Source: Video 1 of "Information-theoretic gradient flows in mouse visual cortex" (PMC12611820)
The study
The authors develop a mathematical way to describe how distributions of neural activity are transformed between cortical regions, and apply it to published calcium recordings from the visual cortex of five mice (M1–M5). Six areas were mapped: primary visual cortex (V1), lateromedial, anterolateral, rostrolateral, anteromedial and posteromedial.

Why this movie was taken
It shows a segment of the input recordings over time. Grey level is fluorescence of the calcium indicator GCaMP6s (brighter when calcium rises). Five cortical outlines stand in a row, one per mouse, presumably M1 to M5 from left to right (not labelled); white lines are presumably borders between areas, also unlabelled. The text calls the data two-photon, but its ethics statement calls the dataset wide-field. Recordings were made during natural movies or a constant grey screen; which applies here is not stated. Frame interval, scale and brightness scaling are not given; 130 frames.

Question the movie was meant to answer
How does the calcium signal vary over time and space within and between the outlined areas in each mouse?

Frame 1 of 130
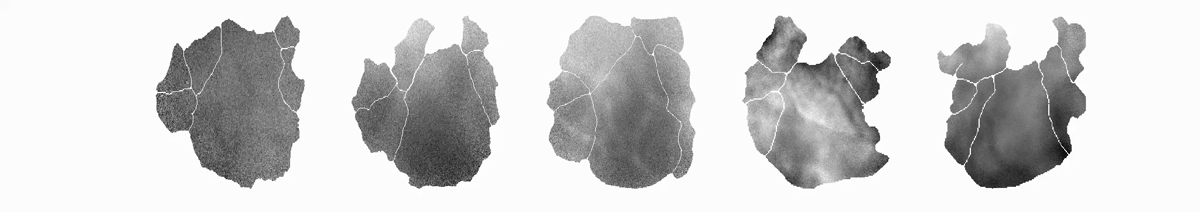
Each outline is a patch of one mouse's visual cortex. The largest compartment is presumably V1, which receives retinal input through the thalamus, and the smaller ones around it are probably the higher visual areas that exchange signals with it. When neurons fire, calcium enters through voltage-gated channels and binds GCaMP6s, which brightens. This slow indicator smears spikes over hundreds of milliseconds or more, and the smooth signal without visible cell bodies fits wide-field imaging, in which each point pools many neurons and their processes. The recording probes how this pooled activity is distributed within areas and passes between them, whether driven by a film or arising spontaneously under a grey screen.

At this moment the five cortices are in different states. The fourth mouse has the most finely structured pattern: calcium is relatively high in patches and bands across its presumed V1, and low in the medial areas beside it. The fifth has the clearest difference between areas, with a bright anterior-lateral area above a dimmer V1 that is only faintly raised in its middle. The second and third show shallow gradients, with higher signal in some flanking areas than in V1, and the first is nearly uniform and dominated by grain. Brightness differences between mice cannot be read as activity differences, and a single frame cannot separate activity from uneven indicator expression.

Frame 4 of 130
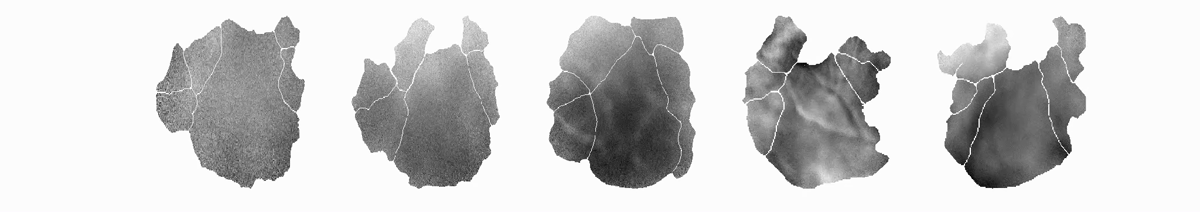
Calcium in the third and fourth mice's presumed V1 falls relative to the neighbouring areas, so their pooled firing has probably declined, leaving pumps and exchangers to clear calcium while GCaMP6s releases it. The third V1 drops mostly in one step by frame 2 and stays low, while the large area in front keeps a higher signal and a faint band persists in a lateral area. The fourth's V1 and lateral areas fade more gradually, and its oblique streaks stay in place instead of travelling, which suggests fixed local populations or vessel shadows.

The fifth mouse's anterior-lateral area stays brightest as its V1 dims at frame 2, then both gain by frame 4, so the two areas keep different levels of activity. The first mouse brightens at frame 3 by similar amounts in every area while no pattern rises above its grain. Each outline seems to be stretched over its own grey range in every frame, so this uniform change says nothing about firing; only changes in the ranking of areas do. The second only fluctuates.

The relative shifts in the third and fourth could reflect visual input or arousal; blood absorption changes could also contribute if the imaging is wide-field and uncorrected.

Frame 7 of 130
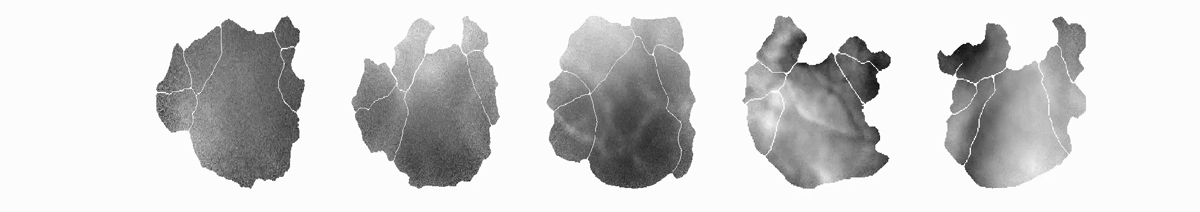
The fifth mouse's cortex reverses its balance of activity. Its anterior-lateral area loses calcium stepwise, going from the brightest region to the darkest, while its presumed V1 and medial flank gain calcium from frame 5, V1 first at the posterior-medial end and then across most of the area by frame 7. A single brightness rescaling cannot reverse this order, so the two areas are probably recruited separately.

A low-calcium band straddles V1's lateral border from frame 5 and still marks it, more faintly, at frame 7. In mice, V1 and the lateromedial area hold mirrored maps that meet along this border, where lateral cortex represents the nasal visual field (PMC5218535), so neurons on both sides serve neighbouring parts of the visual field. Shared weak drive or suppression there could explain the band, though a spontaneous wave could too.

In the fourth mouse, calcium climbs in the posterior-lateral area and partly recovers in V1, while the anteromedial flank dims; the streaks stay fixed. The third mouse's V1 bands also stay put. The first mouse's brightness falls back in all areas without forming a pattern, and the second changes little.

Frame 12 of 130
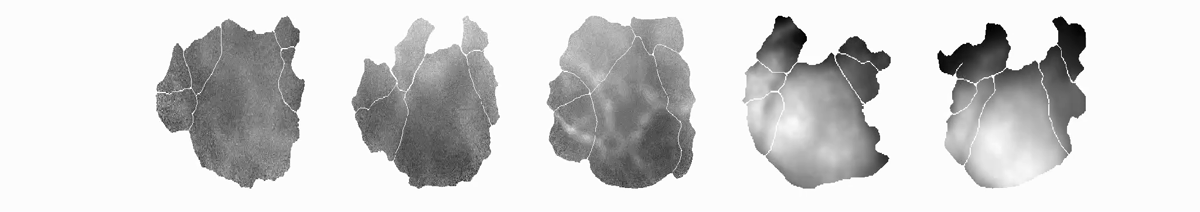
The fourth and fifth mice recruit their presumed V1 and lateral areas broadly, while calcium in the anterior-lateral and medial areas is relatively low. The pattern also rises steeply above the grain in both, more than doubling between frames 7 and 12, so this is a real gain in signal rather than a change of display scale. In the fifth, V1 and the presumed lateromedial area brighten by frame 8 on either side of the low-calcium border band, which then fills by frame 9. The V1 peak shifts toward that border and holds through frame 12. Such mirrored spread fits linked retinotopic maps, driven by a changing image or by a spontaneous wave.

The fourth's streaks give way to smooth patches by frame 9, with a focus developing beside V1's lateral border. The streaks were probably a weak vascular pattern, now outweighed by neural signal. Similar timing in two mice hints at shared visual input, if their recordings are stimulus-aligned.

In the third, V1 and the posterior-lateral area gain on the front area, which stays brightest, while vessel-like bands remain fixed across V1. The first becomes faintly patchy; the second only fluctuates.

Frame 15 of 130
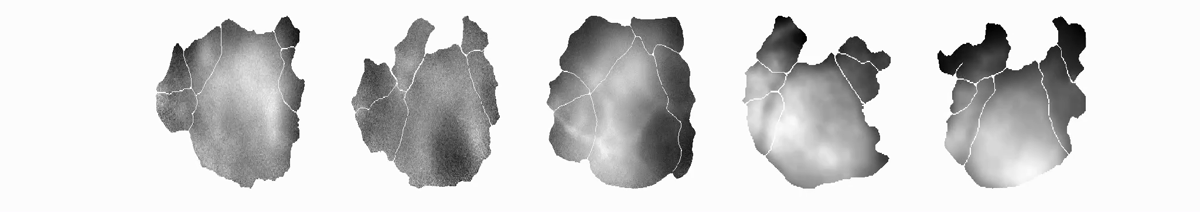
The first and third mice recruit much of their presumed V1 almost at once. In both, calcium changes little through frame 14, then climbs sharply by frame 15, and the pattern more than doubles relative to the grain. The first mouse's V1 forms a crescent along its anterior and medial parts around a less active posterior-lateral core, and a patch in the adjoining anterior-lateral area brightens too. V1 and this area probably respond together through matching maps. The third mouse's V1 rises through the centre and posterior-lateral end while its posterior-medial part stays low and its front and medial areas dim; neural signal now largely hides the vessel-like bands.

The second mouse redistributes in the same step: its anterior areas dim, most of V1 gains signal, and posterior-medial V1 is left as a dark focus, as in the third. Weaker drive or local suppression there could explain it.

This shared onset favours stimulus-aligned input, but recruited regions differ, and frame-by-frame rescaling may exaggerate the dimming. The fourth mouse barely changes, while the fifth's V1 peak shifts to the posterior edge.

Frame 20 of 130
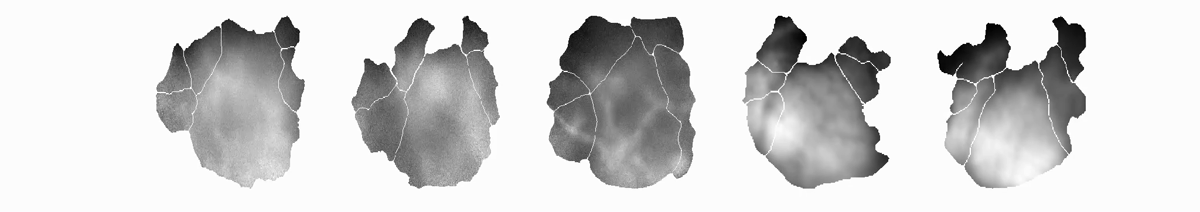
The first and third mice take their V1 burst to a peak at frame 16 and then let it decay, but not evenly. At frame 16 the first mouse's broad crescent contracts to a focus at the anterior-lateral edge of V1, and the third's does so by frame 17; in both, the focus extends across the border into the adjoining area. The second mouse gains an anterior V1 focus, strongest relative to the grain at frame 18, while its posterior-medial low slowly fills. All three foci fade around frame 19, and posterior V1 then becomes relatively bright in the first and third. In mice, anterior cortex represents mainly the lower visual field and posterior cortex the upper (PMC5218535), so a changing film could drive this shift. The matched timing supports stimulus alignment, though a shared stimulus remains unproven.

As the third mouse's neural signal falls, its fixed branching bands stand out again around dimmer patches. They are probably vessels, whose fluorescence changes less than that of the tissue between them.

The fourth and fifth mice hold nearly steady patterns, so any shared drive does not reshape every cortex alike.

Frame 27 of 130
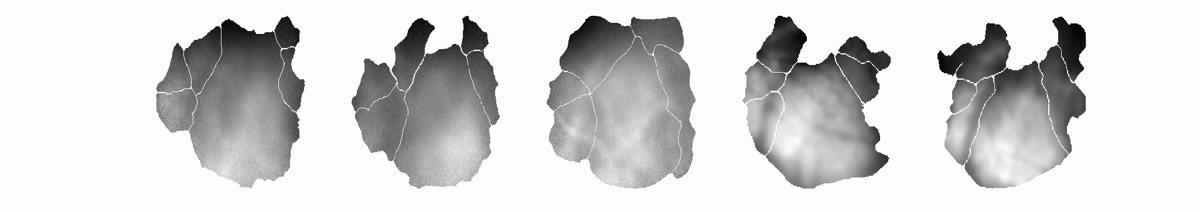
The first three mice again shift activity across their presumed V1 over a similar few frames, this time toward the posterior-medial part. In the third, calcium rises from frame 21 in anterior-lateral V1 and across the border into the adjoining area, peaks around frames 22–23, then fades by frame 25 as posterior-medial V1 fills. In the first and second, signal builds along posterior-medial V1 from about frames 22–23 while anterior and lateral V1 dim, then spreads along the posterior end by frame 27. In mice, medial V1 represents the peripheral visual field, so moving image content could drive this shift; a spontaneous wave remains possible.

The third mouse's bands lose contrast steadily from about frame 20 although V1 stays strongly active, so they do not simply follow the neighbouring neurons. Blood volume rising after the burst would do this, because blood absorbs both excitation and emitted light (PMC12119086).

The fourth and fifth keep V1 broadly active. The fourth's oblique streaks re-emerge, now dark where they were bright before frame 9, which also fits vessels filling with blood, while its low-calcium patches beside the lateral border deepen.

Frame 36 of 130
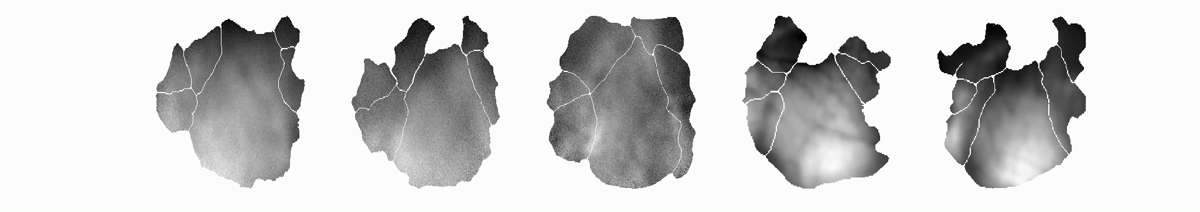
The third mouse's V1 activity peaks and collapses. A posterior-medial band sharpens through frames 29–30, spreads across posterior V1 by frame 31, then fades, and most of V1 and its medial flank is dim by frame 35. As the band is lost, a narrow focus emerges on the border with the presumed lateromedial area. In mice, both maps meet there at the vertical meridian, so neurons serving the same part of the visual field may be jointly driven, or a small wave may linger there. The grainier signal and relatively brighter front area suggest that weakened activity leaves noise and baseline differences more exposed, perhaps helped by rescaling.

The first mouse spreads its posterior activity forward through central V1 by frame 33. The second dims after frame 30, with slight recovery at frame 36.

From about frames 31–33 the fourth mouse shifts its V1 peak posterior-medially, and the fifth concentrates activity at the posterior end. Posterior V1 represents the upper visual field, so a film could drive both, but the mice's different patterns leave internal dynamics possible.

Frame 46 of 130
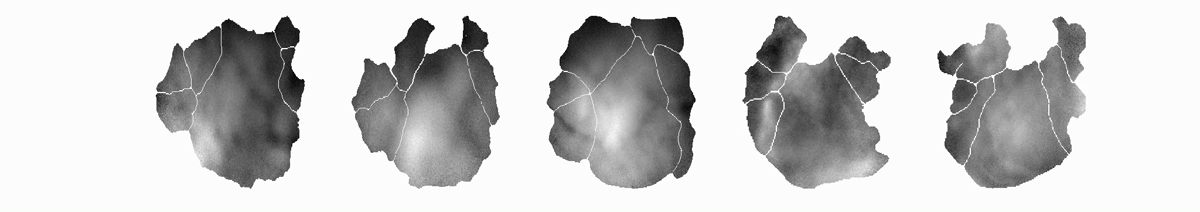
The first three mice recruit lateral V1 by frame 43. The second shows an anterior-medial focus at frames 40–42, and a separate population at the lateral border lights up at frames 42–43 as the first fades, with no signal seen travelling between them. In the third, the border focus of frame 36 is gone by frame 41; a new one appears farther forward at V1's lateral border at frame 42 and then extends posteriorly and inward by frame 46. The first forms a posterior-lateral focus as medial V1 dims. In mice, lateral V1 represents the central visual field, so a film could drive all three, though a spontaneous wave is possible. Narrow dark patches and bands also appear in fixed places in these mice, probably vessels holding more blood after the burst.

The fourth and fifth mice spread activity towards lateral and central V1 through frame 44, then lose this pattern at frame 46, and flanking areas that were low become relatively bright. In the fourth, a dark lateral-area band turns bright in place, as expected of a vessel. The pattern drops from roughly 65–90 times the grain to 20–30 times in one frame in both mice. GCaMP6s usually decays more gradually, so a recording break or baseline reset is more likely than a drop in firing.

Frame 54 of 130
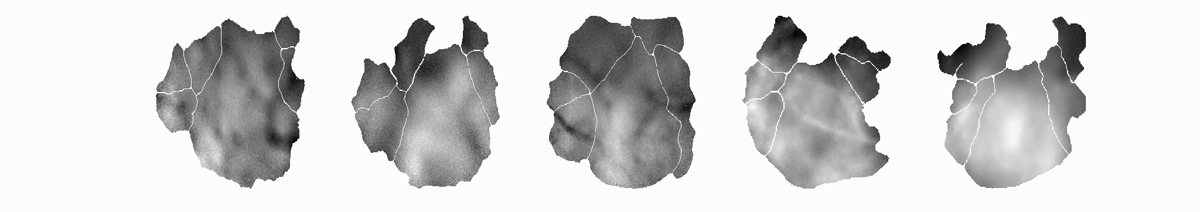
The fifth mouse's presumed V1 falls low relative to its neighbours and then becomes active very quickly. The low begins in posterior-lateral V1 around frame 49 and covers most of V1 and the lateral flank by frames 52–53, leaving the anterior-lateral area brightest. One frame later, V1 has a strong central focus, signal extends into the lateral areas, and the anterior-lateral area and medial flank are relatively dark. Rescaling alone cannot reverse this order. Before frame 54 the pattern stays weak against the grain, and the recovery comes eight frames after the apparent reset, the same wait as from the start of the movie to the recruitment at frames 8–9. A stimulus switching on after a baseline period is therefore the likeliest cause, although rebound firing after a silent phase remains possible.

In the fourth mouse, activity spreads from a posterior-medial focus along posterior V1 by frame 53, then fills V1 and, most steeply, the lateral areas at frame 54. The matching rise favours common input, though its fixed vessel-like streaks remain bright.

The first three mice gradually lose their contrast. The third's central focus spreads posteriorly, then fades, exposing dark, vessel-like bands. Similar dark marks deepen in the first mouse and, as an oblique stripe along medial V1, in the second.

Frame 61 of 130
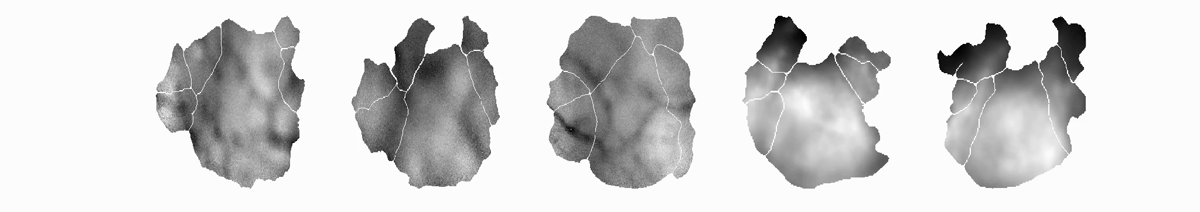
The third mouse briefly re-excites central V1, then shifts its activity posterior-medially. The central focus recovers sharply by frame 55, stays strong through frame 57 and is almost gone by frame 59, so the fade I described earlier was only a pause. Posterior-medial V1 also gains calcium from frame 55 and outlasts it. The oblique dark band between the two populations stays in place, so it is probably a vessel, and the shift looks more like separate recruitment than a wave crossing the tissue.

By frame 59 the first mouse also loses posterior-lateral V1 signal as anterior-medial V1 rises, and the second's central V1 dims. This shared timing again favours stimulus alignment, with drive perhaps moving towards the peripheral visual field.

The fourth and fifth sustain their V1 recovery. The fourth's medial flank joins by frame 55 while its anterior-lateral area falls, and its streak fades beneath smooth neural signal. The fifth's central peak broadens posterior-medially. Their persistence makes a momentary rebound alone less likely.

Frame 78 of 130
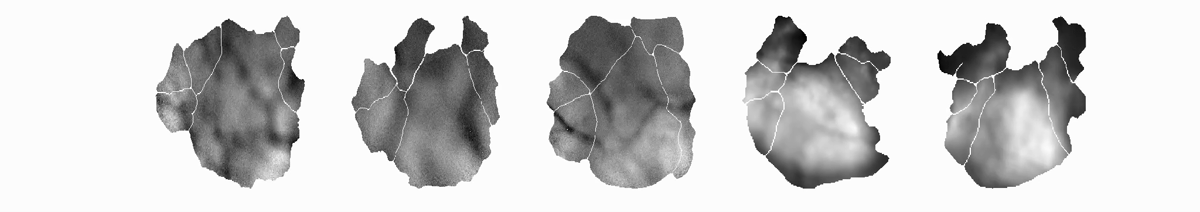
The second mouse's V1 loses most of its advantage over the areas around it, then regains part of it. The anterior areas climb from far below V1 to almost its level by about frame 70, while the lateral areas match or exceed it; by frame 78 the anterior areas are again well below. The whole outline brightens and dims at the same time, but with each frame stretched separately and the pattern weak against the grain, this does not show that the whole cortex was recruited. Waning V1 drive, with a slow fluctuation in the flanking areas, would be enough. An anterior-medial V1 focus strengthens by frame 67, beside an oblique dark stripe along posterior-medial V1. The stripe has kept its place since about frame 50 and deepens in step with the third mouse's dark bands, so it is probably a vessel rather than inhibited neurons.

The fourth and fifth mice keep central V1 active but lose signal along its posterior margin, first seen in frames 64–67. This shared retreat could reflect weaker upper-field input. The fifth's lateral area brightens around frames 67–69 then eases, probably a transient response linked to V1.

The third mouse's posterior-medial activity extends along posterior V1 around frames 67–69, then weakens around its fixed dark bands. The first forms a posterior-medial V1 focus only by frame 78, between its own fixed dark patches.

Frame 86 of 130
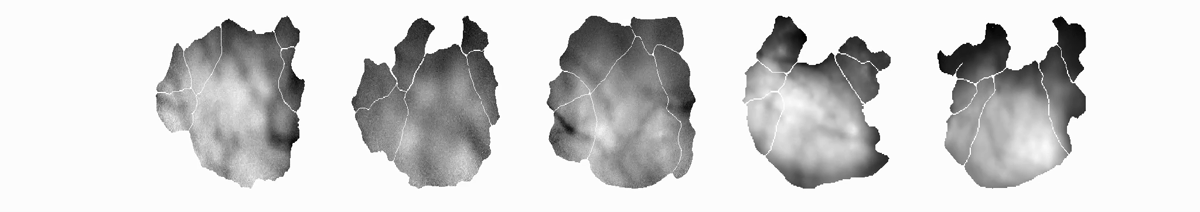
The third mouse recruits part of its front area shortly before central V1. A focus appears in the front area by frame 81, just across the V1 border, peaks around frame 82 and weakens as central V1 rises to its own peak by frame 85; by frame 86 the brightest spot lies at V1's posterior-lateral border. Posterior-medial V1 is already bright throughout, so the front area does not lead V1 as a whole, and no signal is seen crossing between them. A spontaneous wave, feedback or separately timed visual drive would all fit. The dark oblique bands stay in place, dulled by the surrounding signal.

The first mouse gradually recruits central V1 from about frame 81 until its posterior-medial focus merges into a broad rise. In the second mouse a posterior-medial focus grows beside the oblique dark stripe, which becomes shallower but keeps its place, as a vessel would.

The fifth mouse regains posterior V1 signal by frames 85–86 as its peak flattens, and the fourth does so less clearly. This would fit renewed upper-field input.

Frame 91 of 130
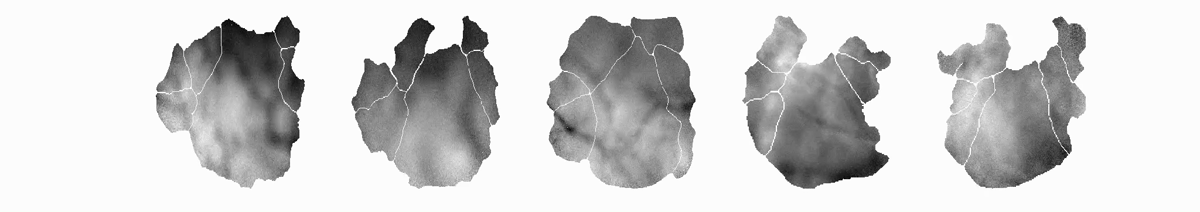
The fourth and fifth mice abruptly lose their V1-dominated patterns between frames 90 and 91. Until then the fourth concentrates signal near V1's lateral border while its medial and posterior parts dim, and the fifth keeps a posterior-medial focus. One frame later, their previously low anterior-lateral areas are relatively bright and the signal is grainier. Rescaling alone cannot reverse this order. A sudden drop in V1 drive is possible, but so complete a change, about 45 frames after the similar one at frame 46, makes a recording or trial boundary, or a baseline reset, more likely.

The first three mice change smoothly, so any boundary does not affect all recordings alike. Anterior V1 quiets in the first and second. The first keeps posterior-lateral activity, while the second's posterior-medial focus strengthens by frame 89, then broadens through posterior and central V1. This suggests drive is shifting towards populations representing the upper visual field. The third's central activity fades, while its posterior-medial flank gains some signal.

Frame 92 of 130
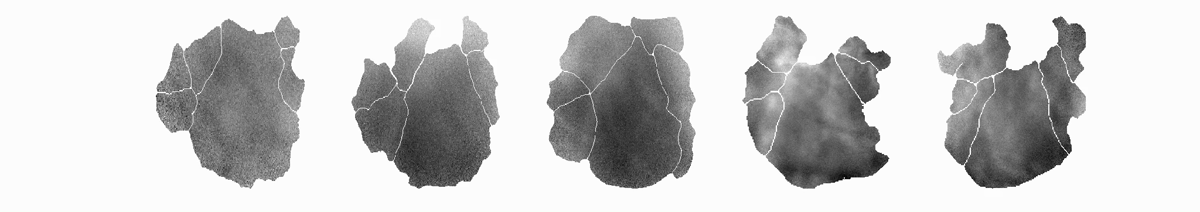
The first three mice lose their activity patterns in a single frame. The first becomes almost uniform, the second keeps relatively high signal only in its front areas, and the third's V1 falls below its front and medial flank. Earlier declines took several frames, as expected when GCaMP6s releases calcium slowly, so a simultaneous collapse in three animals is more likely a trial boundary or baseline reset than neurons falling silent. The result closely resembles their state at frame 1, as if a new segment is beginning. The third's vessel-like bands vanish too, as expected if each point is scaled to its own baseline and little activity has yet built up.

My frame 91 remark needs refining: these mice probably cross a boundary too, one frame later, after about 91 frames rather than two spans of about 45. Same-frame coincidences between the two groups are therefore weak evidence of shared input.

In the fourth and fifth mice, V1 stays low relative to the anterior-lateral areas, without quick recovery.

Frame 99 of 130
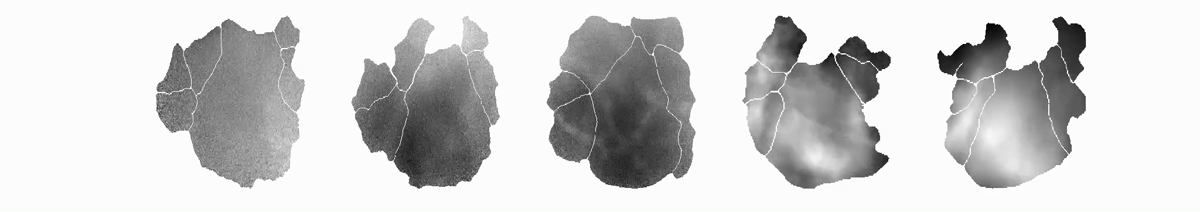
The fourth and fifth mice re-engage V1, but by different routes. The fifth's V1 gains calcium broadly by frame 93 as its anterior-lateral area falls, partly dims by frame 95, then forms a posterior-lateral focus that strengthens through frame 98. By frame 99 this has spread along posterior V1, with a matching rise across the lateral border, as linked retinotopic maps would produce. The fourth stays low until frame 97, then fills V1 and its lateral flank within two frames, peaking posteriorly while its anterior-lateral and medial areas darken.

Both patterns recall frames 9 and 54, and again follow the apparent reset by about eight frames. This supports a repeated trial in which stimulus onset follows a baseline period. The fifth's earlier rise is probably spontaneous.

The first three mice remain weakly active, as before their frame 15 burst. The third's branching bands reappear, brighter than the dim patches between them as they were before that burst. Either tissue signal has fallen below its starting level more than the vessels' has, or vessels that were full of blood at the reset are now emptying and absorbing less light.

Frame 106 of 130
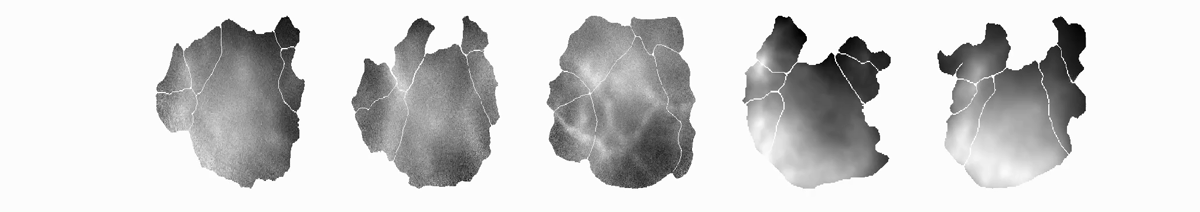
The first three mice switch their visual cortex on together at frame 106, after staying weakly active through frame 105. The third recruits anterior-central V1 and the adjoining front area, with a rise in the lateral area too, while posterior-medial V1 stays low. The second gains a focus where anterior-lateral V1 meets its neighbours as its formerly bright anterior areas fall; the first fills central V1 and lateral areas as its medial flank drops. This jump comes 91 frames after the frame 15 burst and 14 after the reset, so a stimulus following a baseline period is the likeliest cause. The regions match frame 15 only partly, perhaps because this frame catches the response at an earlier moment.

Both the 14-frame wait and the 91-frame spacing are about twice those of the fourth and fifth mice. All five may have followed the same trial timing, sampled at two frame rates.

The third mouse's bands sharpen before the burst and stay bright within it, so blood-volume changes probably contribute alongside neural signal.

The fourth mouse's posterior V1 focus flattens by frame 103, leaving signal along the posterior margin and lateral areas. The fifth's peak moves posteriorly by frame 100 and stays there, perhaps reflecting sustained upper-field drive in both.

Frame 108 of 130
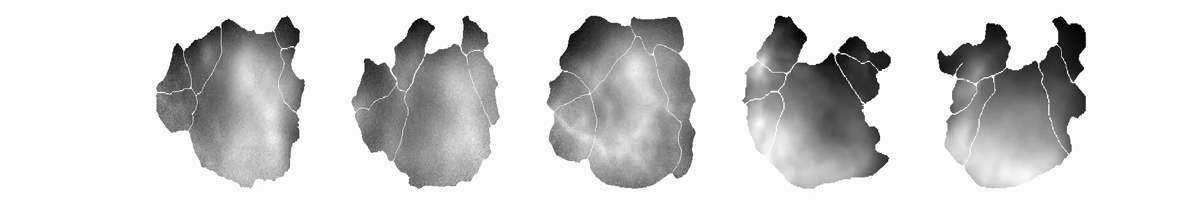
The first three mice sharpen their broad onset into a focus in anterior V1 by frame 107, then extend activity along medial V1 by frame 108. In the first mouse, the focus appears with a fainter patch in the adjoining anterior-lateral area, as matched retinotopic maps would produce. One frame later it weakens while a band strengthens posteriorly along medial V1, and lateral V1 and its flank dim. The second mouse loses its anterior-lateral border focus and spreads signal medially. The third's front area darkens sharply as V1 peaks, then posterior-medial V1 fills and the medial flank partly recovers. This common shift fits drive moving from lower towards more peripheral visual field, though lateral spread within V1 is possible.

At frame 107 the first mouse's crescent and the third's central V1 pattern closely match those at frame 15, which supports a repeated onset response; the second matches less well. A similar onset alone does not show that the images that follow are the same.

The fourth and fifth mice barely change, keeping posterior V1 active.

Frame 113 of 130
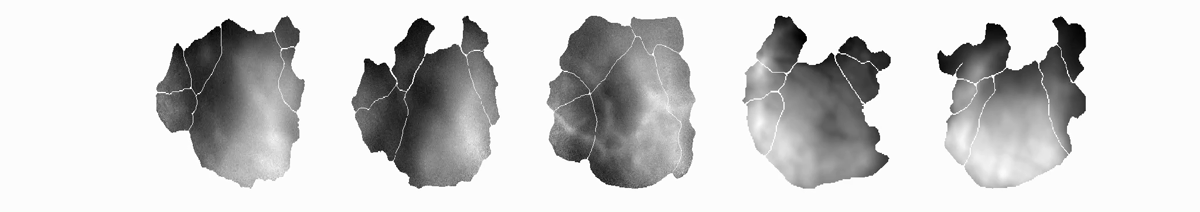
The first three mice withdraw activity from anterior and lateral V1 and sustain it posterior-medially. The third changes fastest: its anterior V1 focus is largely gone by frame 109, leaving an anterior-lateral low, while activity holds along medial V1 and into the medial flank through frame 113. The first mouse's medial band loses its anterior part by frame 110, and the second's posterior-medial focus strengthens from frame 109. Drive moving towards the peripheral visual field would explain all three. The second's sharper lateral darkening at frame 113 could be partly rescaling.

The overall order, anterior V1 first and posterior-medial V1 later, repeats that of frames 16–27. The details do not: the anterior-lateral foci are missing, the third mouse's re-brightening of anterior-lateral V1 around frame 22 has no counterpart, and the second and third reach posterior-medial V1 several frames sooner. Different images and a different internal state are both possible.

The third's fixed bands remain bright, strongest at about frame 111. The fourth and fifth keep posterior V1 active and slowly extend it into central V1, while fine, vessel-like dark streaks emerge in the fourth.

